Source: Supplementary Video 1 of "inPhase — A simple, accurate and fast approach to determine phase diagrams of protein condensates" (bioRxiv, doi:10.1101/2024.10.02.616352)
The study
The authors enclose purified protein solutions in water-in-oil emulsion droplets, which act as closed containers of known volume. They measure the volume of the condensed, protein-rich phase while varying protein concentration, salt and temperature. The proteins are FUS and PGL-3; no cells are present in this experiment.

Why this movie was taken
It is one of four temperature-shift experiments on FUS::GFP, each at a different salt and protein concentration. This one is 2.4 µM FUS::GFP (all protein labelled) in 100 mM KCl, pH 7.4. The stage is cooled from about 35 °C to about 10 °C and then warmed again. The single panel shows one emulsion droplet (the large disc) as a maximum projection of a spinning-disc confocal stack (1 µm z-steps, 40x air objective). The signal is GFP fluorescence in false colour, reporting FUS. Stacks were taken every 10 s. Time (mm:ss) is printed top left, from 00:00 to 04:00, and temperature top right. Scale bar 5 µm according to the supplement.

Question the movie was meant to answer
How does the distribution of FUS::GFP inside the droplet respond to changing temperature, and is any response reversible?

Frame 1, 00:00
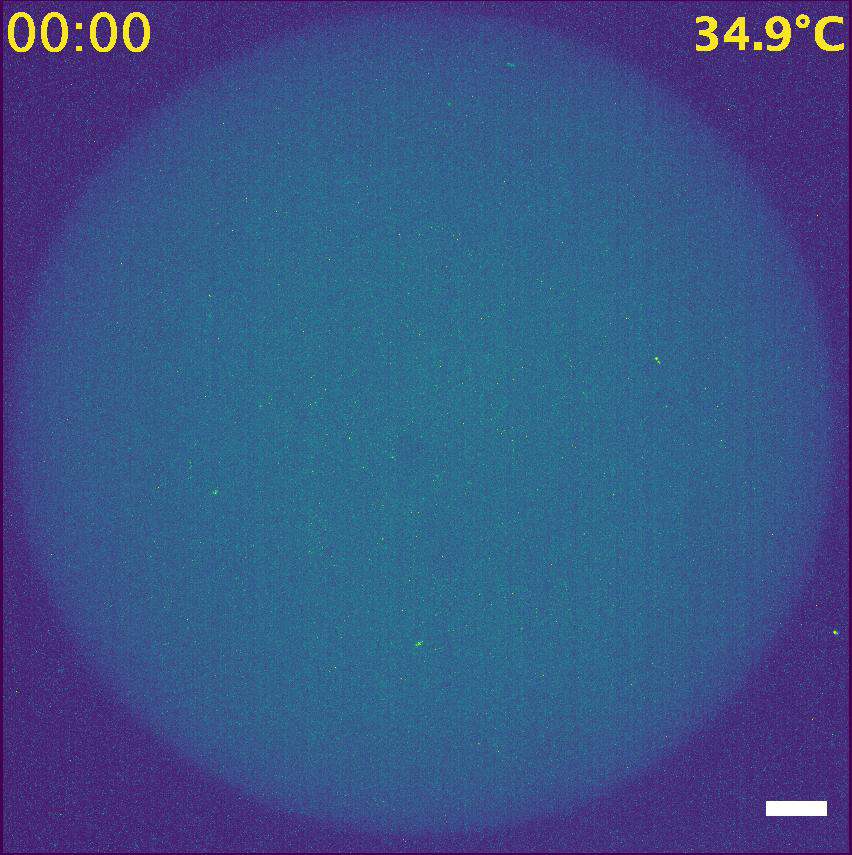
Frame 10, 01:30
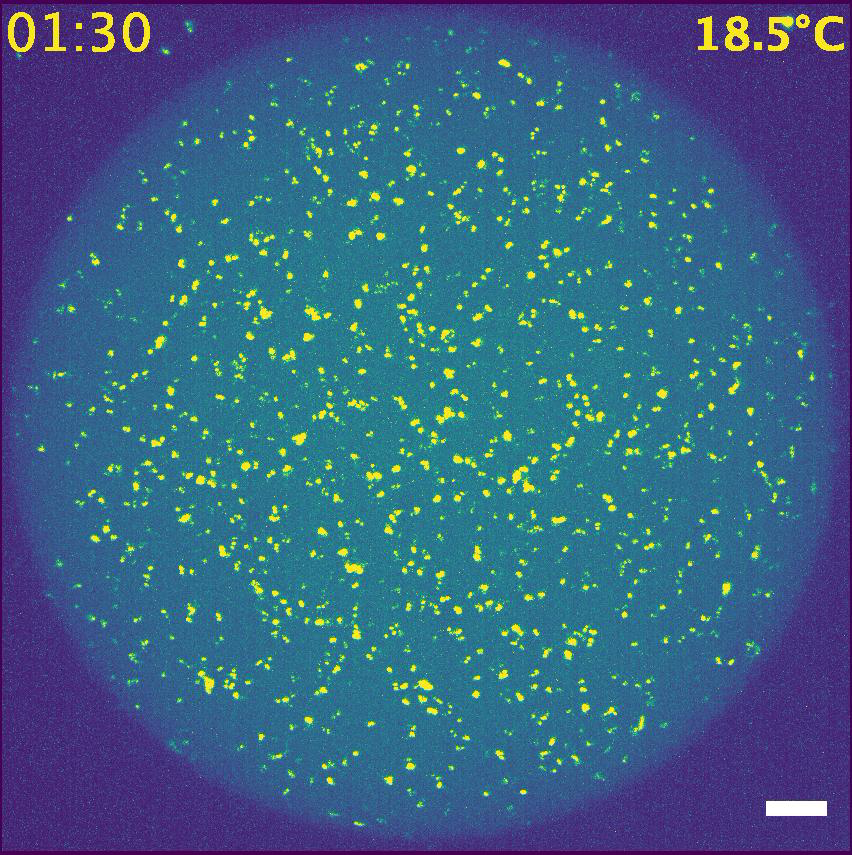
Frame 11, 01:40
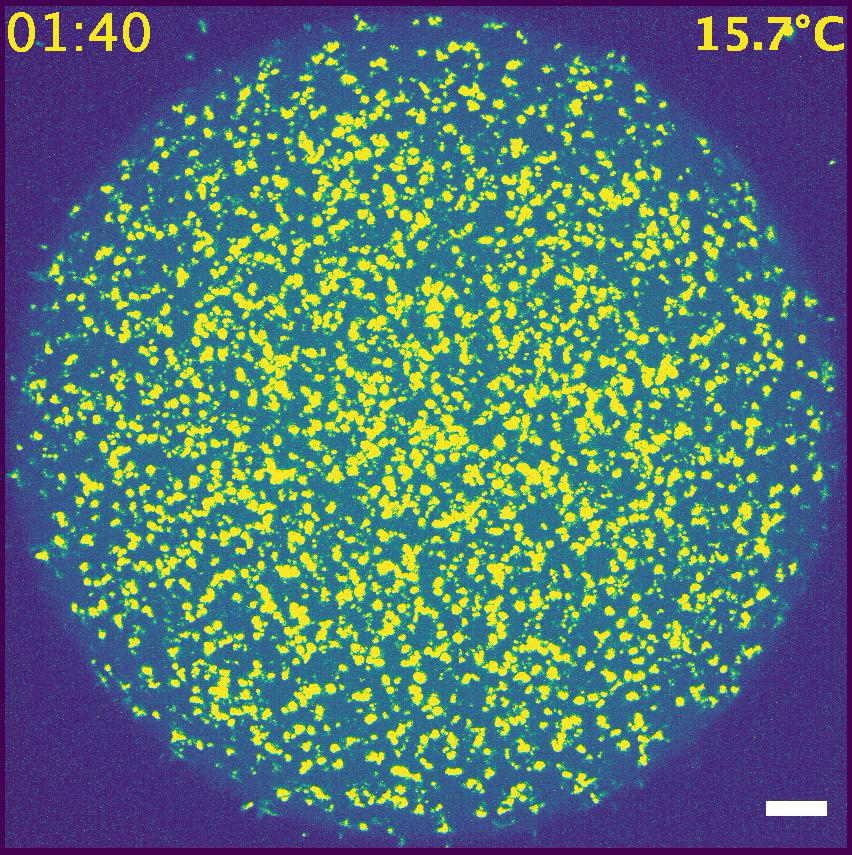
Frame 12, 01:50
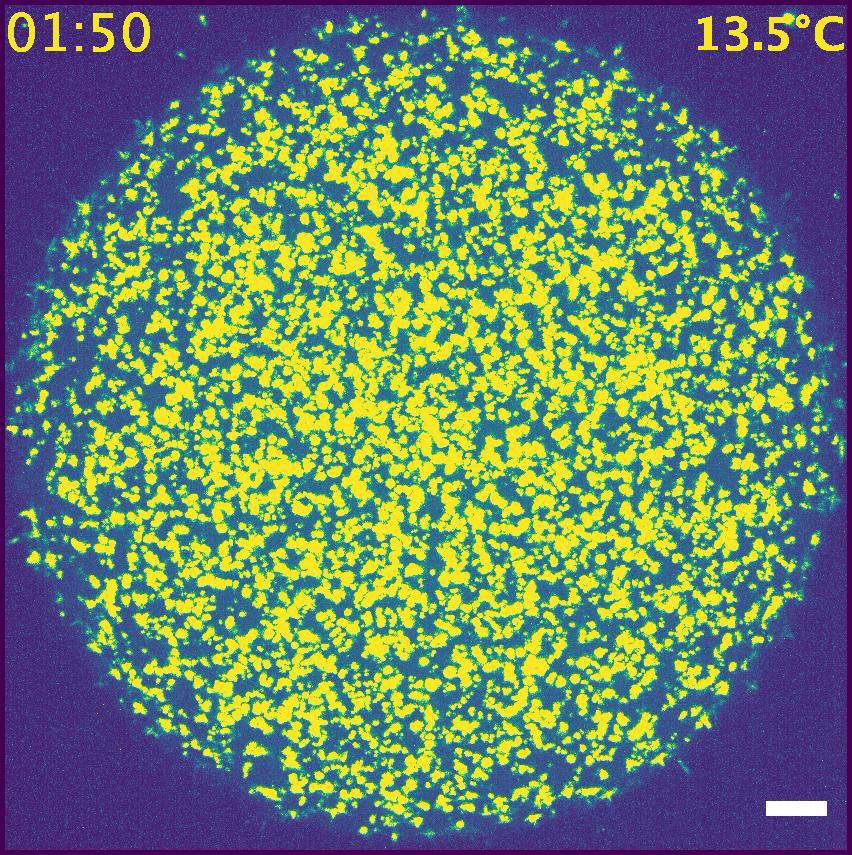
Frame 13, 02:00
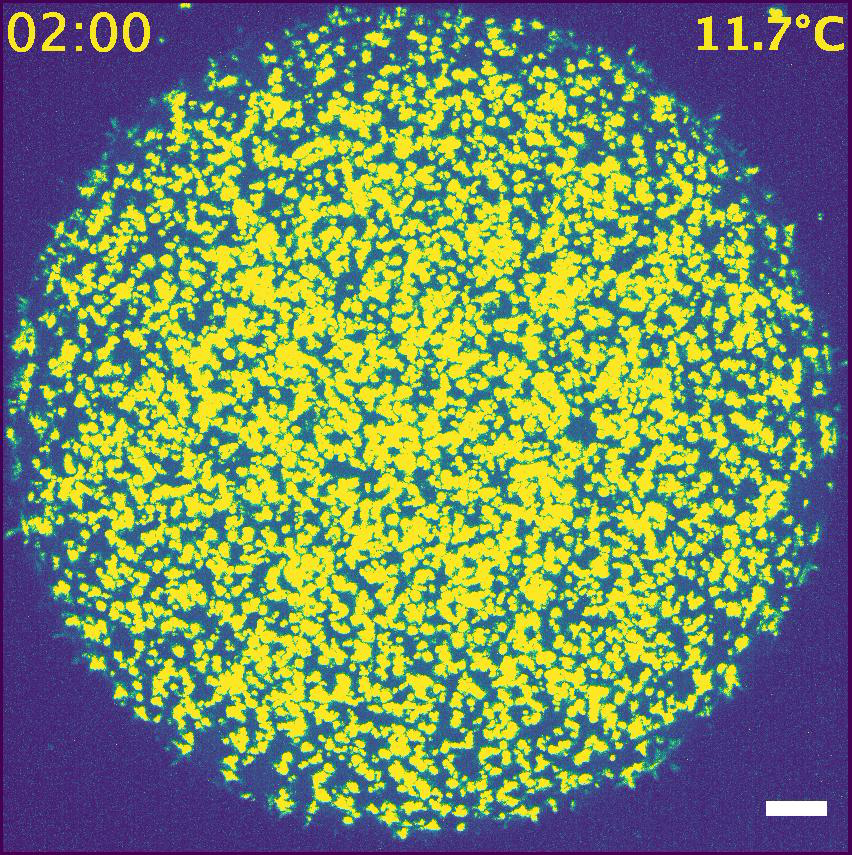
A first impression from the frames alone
Several FUS clusters exist before cooling, move far less than free sub-micrometre bodies should, and brighten first. The notes mention one persistent speck. Across frames 1-9 at least four sparse specks can be linked by position from stack to stack, most of them already visible at 34.9-35.0 °C, where the rest of the FUS is dissolved. They become brighter as the temperature falls, so they are likely to seed condensation. Read from the contact sheets, each shifts only about 1-2 µm per 10 s and stays within a few micrometres for over a minute. A free sub-micrometre body in warm buffer should wander several micrometres in 10 s (established Brownian scaling), so these are several-fold to about 20-fold slower in diffusivity. That suggests they are held at the oil-surfactant interface, or are larger loose assemblies than they look. If so, part of the onset would be heterogeneous nucleation at the interface, not condensation from bulk as the notes assumed. Positions are approximate and identity is inferred from proximity.

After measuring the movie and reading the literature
Warm protein specks grow first, probably drifting freely
Four clumps of the protein FUS are already present in this warm droplet and three of them become among the brightest specks on cooling, but much of their apparent slowness comes from a scale bar that seems labelled at half its true length, and most new specks do not appear at the oil surface.

The tests this claim really needs, three-dimensional tracks and a filtered control, cannot be run on projected movies. What the specks are and whether they seed condensation therefore stay untested.

Four FUS specks are present in this droplet from the first stack at 34.9 °C, and all four can be followed through frames 1-5 (16 of 16 links under 7 µm; 5% by chance). Three of four lead on cooling: A, C and D brighten 2.2-3.2-fold by 28.7 °C while the droplet centre gains 7%, and rank 1, 2 and 4 of 220 at 22.2 °C. B does not. In Video 2 only 2 of 11 warm detections could be followed long enough; they ranked 1 of 46 and 4 of 103.

The motion anomaly is mostly a labelling problem. The captions make the 61-pixel bar 5 µm, but all four rows of Figure 3b give 0.16-0.17 µm per pixel, as the optics predict. The bar is then about 10 µm. Corrected diffusivity is 0.27 µm²/s (95% 0.18-0.48), that of a free body 0.65-1.8 µm in radius. This is larger than the specks look, so a loose assembly or some extra drag remains possible. Video 2 specks move faster, 0.75 µm²/s.

Onset is not mainly at the interface. In frames 9 and 10, 45% and 33% of specks lie within half the radius; a filled volume predicts 36% and a shell, allowing for flattening, 22%. Video 2 gives 34-35%. Injected specks show that the detector would have revealed a shell, though rim dimming is not modelled and frame 9 is more central than a perfect ball. One of four specks, D, moves as a surface-bound body might; B does the opposite.

Warm specks occur in 2 of 4 movies, at 100 and 150 mM KCl, and these keep over 130 specks after reheating; 200 mM keeps 4-9 and 300 mM 0-1. I infer one kind of slow-dissolving assembly, possibly formed when salt was lowered after filtration. Against this, the Methods place samples outside the binodal during preparation. One droplet per salt cannot separate salt from droplet.

The paper reports the later remnants but, in what I read, not the earlier specks. Sub-saturation clusters and thermal-history effects in FUS are known. What is left is modest: an early-growing minority, 4 of about 700 specks by 18.5 °C. The practical by-product is the two-fold scale discrepancy. Raw z-stacks and a sample refiltered and held warm would decide the rest.

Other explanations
1) Held at the oil interface: one or more of the four specks about 15%; main route of onset under 5%. For: D (0.9 R) moves less radially (1.0 µm) than tangentially (2.5 µm), ratio 0.40; a sphere predicts 0.44, the flattened shape 0.54; one-sided p = 0.014, 1 of 4 specks, chosen afterwards. A and C are 0.65, weaker; B is 1.7, opposite. Video 2 warm outer steps show none (1.15 at z>10). Onset positions against: within 0.5 R lie 99 of 220 and 230 of 702 specks (frames 9, 10) and, in Video 2, 35 of 103 and 94 of 267. Filled volume predicts 36%, flattened shell 22% (p below 0.003 in all four), extreme flat discs 28% (rejected in three of four; Video 2 frame 9 p = 0.10). Injected test specks show the detector itself does not hide a shell: recovered shell 15-17%, ball 35-37%. Not a perfect ball either: frame 9 is too central (p about 0.003), frame 10 slightly too peripheral (p = 0.03); Video 3 (6 of 22) cannot decide. Optical dimming near the rim is not modelled.
2) Mislabelled scale as main source of the claimed slowness: about 90%.
3) Identity switches: under 5% in frames 1-5; about 20% for B or C later.
4) GFP brighter when cold: adds at most about 7% by frame 7, against 2.2-3.2-fold.
5) Equilibrium sub-saturation clusters: about 10%; known ones are smaller.
6) Dust coated by FUS: about 10%; salt pattern argues against, from one droplet each.

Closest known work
Nearest opened result: the source preprint 10.1101/2024.10.02.616352 (remnants after reheating at low salt). Left as new: the specks that precede cooling, and 3 of 4 leading in brightness.
PMC11116469 (opened, passages): FET proteins form rare mesoscale clusters, hundreds of nanometres, in sub-saturated solution; micron-scale condensates of FUS-SNAP in 100 mM KCl only at or above about 3 µM. Same: assemblies outside the two-phase region. Differs: ensemble methods, smaller, no cooling or tracking.
PMC8811844 (opened, passages): FUS LC condensates formed cold are kinetically trapped but dissolve completely at 40 °C. Same: thermal history matters. Differs: FUS LC at 200 µM, no remnants.
PMC10183042 (abstract only): FUS nanofibrils below the concentration for phase separation. PMC12673092 (abstract only): FET clusters and ATP.
None of the openings returned by my seven searches described this case; the search covers only open papers.

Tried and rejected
Displacement correlation of about 200 post-cycle specks: too noisy; excess reaches one half near 5-6 µm at 10 s. Linking dense remnants favours short steps (next candidate 6-10 µm), so those diffusivities are lower limits. Confinement from longer lags: A and B rise at first, C and D flatten; seven steps each decide nothing. Radial/tangential ratios in remnant outer specks are inconsistent (0.46 to 1.36). Following all Video 2 warm specks: 9 of 11 failed. Drift: droplet centre moves only about 1-2 px through frame 9. Counts while the droplet is crowded (frames 11-22) are invalid because the threshold is swamped. Detector controls: 0 in warm Video 4, hundreds when specks are visible; injected specks recovered. Two early scripts failed.

